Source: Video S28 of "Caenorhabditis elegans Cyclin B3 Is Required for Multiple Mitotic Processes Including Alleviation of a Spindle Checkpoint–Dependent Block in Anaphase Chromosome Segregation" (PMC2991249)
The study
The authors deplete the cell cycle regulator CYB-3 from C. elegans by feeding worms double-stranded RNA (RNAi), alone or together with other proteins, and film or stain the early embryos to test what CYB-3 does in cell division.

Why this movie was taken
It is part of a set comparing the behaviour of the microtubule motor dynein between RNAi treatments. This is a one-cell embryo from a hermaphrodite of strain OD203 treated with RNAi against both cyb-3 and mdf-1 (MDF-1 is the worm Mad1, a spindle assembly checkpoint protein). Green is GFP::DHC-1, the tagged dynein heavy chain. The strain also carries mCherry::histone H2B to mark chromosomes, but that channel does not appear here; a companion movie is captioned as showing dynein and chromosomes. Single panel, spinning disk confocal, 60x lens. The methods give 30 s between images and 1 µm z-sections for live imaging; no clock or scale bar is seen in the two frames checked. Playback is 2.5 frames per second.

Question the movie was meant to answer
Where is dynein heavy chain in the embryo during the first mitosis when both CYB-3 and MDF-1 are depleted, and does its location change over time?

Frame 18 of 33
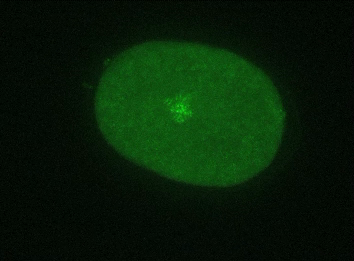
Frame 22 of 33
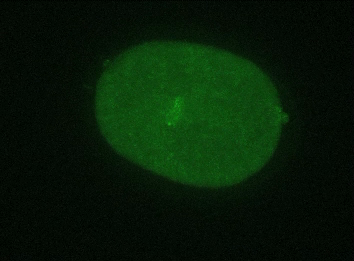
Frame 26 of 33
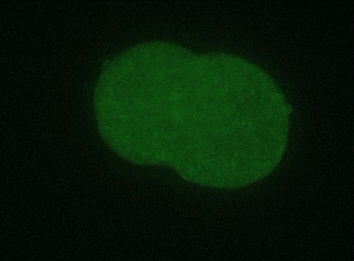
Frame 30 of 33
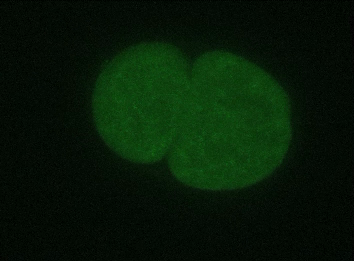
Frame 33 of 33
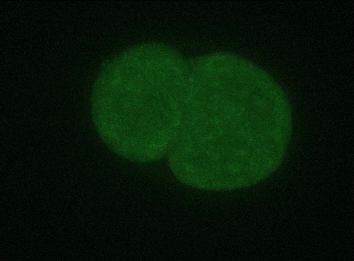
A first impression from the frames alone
The cleavage furrow starts to indent before sister chromatids visibly separate. Frames: shallow indentations appear on both sides by frame 25, just as dynein fades from the plate, and the furrow is clear by frame 26. The histone movie described in the notes still shows one compact plate in frame 25 and two masses in frame 26. Established: in normal zygotes the furrow follows anaphase onset, and spindle elongation helps position it. Inference: losing MDF-1 with CYB-3 restores dynein release and separation, but the cortex may still run ahead of the chromosomes. The cyb-3 single-depletion embryo, which furrows with dynein still on its chromosomes, could be an extreme case of the same uncoupling. Mitotic kinase activity may fall enough for cortical contraction before cohesin is fully cleaved. The order rests on one frame interval and one plane.

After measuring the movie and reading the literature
Cell pinches as its chromosomes begin to split
In one of two worm embryos lacking both cyclin B3 and the checkpoint protein MDF-1, the cell began to pinch one frame (30 s) before its chromosomes were seen to part, but the chromosomes may already have begun to part unseen.

The decisive tests come first, because they are missing. Telling whether the cell pinched before its sister chromosomes began to part needs faster imaging and more embryos; there are two double-depleted embryos, at 30 s per frame. Kinase, cohesin and myosin were not imaged.

What is seen: in this zygote lacking cyclin B3 (CYB-3) and MDF-1, the cortex is convex until frame 22, may start to turn on one side at frame 24, is dented on both sides at frame 25 and becomes the true furrow by frame 27. Histone in the companion movie of the same embryo is one mass at frame 25 and two at frame 26. Dynein is gone from the plate by frame 25. The first reader's frames are correct.

What counts against a reversal: the other double-depleted embryo separates at frame 34 and dents at frame 35, and the paper's Fig 3C shows that normal order. The count is 1 of 2. In this embryo the histone at frame 25 is slightly wider than in frames 23-24, and the first visible gap, 17.9 pixels, is the largest of the four separating embryos, so sisters may have begun moving at or before frame 25. I put a true reversal here at about 30%.

What survives is narrower: a short interval. Furrow minus visible separation is -1 frame here, +1 in the other double embryo, +1 to +2 in the control and about +2 in the mdf-1 embryo, the last judged by eye because its contour test failed. The cyb-3 embryo furrows and never separates. One embryo per remaining condition cannot establish a trend.

A late anaphase with other exit events continuing would fit. The paper plots longer metaphase and shorter telophase with unchanged time to centrosome breakdown in cyb-3;mdf-1 embryos (Fig 3D), and centrosomes that separate late (Fig 4D). But time from nuclear envelope breakdown to furrow varied from about 3 to 6.5 minutes, so a fixed cortical clock is not shown.

The nearest opened work is the source paper itself, which reports furrowing through unsegregated chromosomes in cyb-3 alone, and a Drosophila study reporting the same after Cyclin B3 loss. An earlier fly paper on cyclins and cytokinesis timing could not be opened.

Verdict: the frames are right, the reversal is unproven, and the short interval in one of two embryos is a modest extension of a known phenotype.

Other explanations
1. Sampling and resolution: sisters began parting at or just before frame 25, unseen, so onset was about simultaneous. For: large 17.9 px first step and slightly wider frame 25. Against: frame 25 width is within frames 20-22; upper flank already 0.99 at frame 24. About 60% as the account of the literal reversal; it does not by itself explain the shortened interval.

2. Chance variation between embryos, or the dynein-tag strain. For: 1 of 2; S10 is a different strain with normal order. Against: both double embryos are at or below the low end of control and mdf-1. About 40%.

3. Chromosome-autonomous delay (cohesion or condensation) with normal cytoplasmic timing. For: CYB-3 loss perturbs condensation and kinetochore shape. Against: smc-4 metaphase and anaphase timing is near normal (Fig 3D); separation is clean. About 10%.

4. Returning pseudocleavage or ruffling. Against: the new dent becomes the completed furrow. About 3%.

5. Focus, drift or segmentation artefact. Against: bilateral, progressive, in both files. About 2%.

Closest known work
Nearest opened: PMC2991249 (source): furrowing through unsegregated chromosomes in cyb-3 alone, same organism. Left as new: only the near-simultaneous furrow and separation in one of two cyb-3+mdf-1 embryos.

PMC7660922 (opened passages): CycB3-depleted Drosophila cells that fail anaphase sometimes divide through unsegregated chromosomes; the authors link this to CycB3 negatively regulating furrowing, citing Echard & O'Farrell 2003. Same principle; fly cells, no checkpoint co-depletion.

PMC2754242 (Echard & O'Farrell 2003): could not be opened; known here only from that citation, and possibly the nearest mechanism, so novelty is not secure.

PMC3411242 (opened passages): cyb-3 dosage and mdf-1 in anaphase timing; no furrow passage returned.
PMC4171520 (opened passages): separase in worm embryos; nothing on this order.
PMC9340479 and PMC5993333 (abstracts only): fission yeast, uncoupling of mitosis and cytokinesis; furrow ingression in early anaphase.

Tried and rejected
Rejected: 'furrow first' as a general property of the double depletion (1 of 2; S10 and Fig 3C normal).
Corrected: my earlier statement that frame 25 is no wider than the plates before it; it is slightly wider than frames 23-24.
Failed test: automatic contour for S25 (mdf-1) followed neighbouring tissue and gave no usable lower flank, so its furrow time is by eye. S27's lower flank merges with neighbours and was discarded; its upper flank agrees with the eye. Convex-hull depth was too insensitive to the first shallow dents.
Checked and absent: duplicated frames. Pixel distances are compared across movies without scale bars, so the extrapolation is approximate.

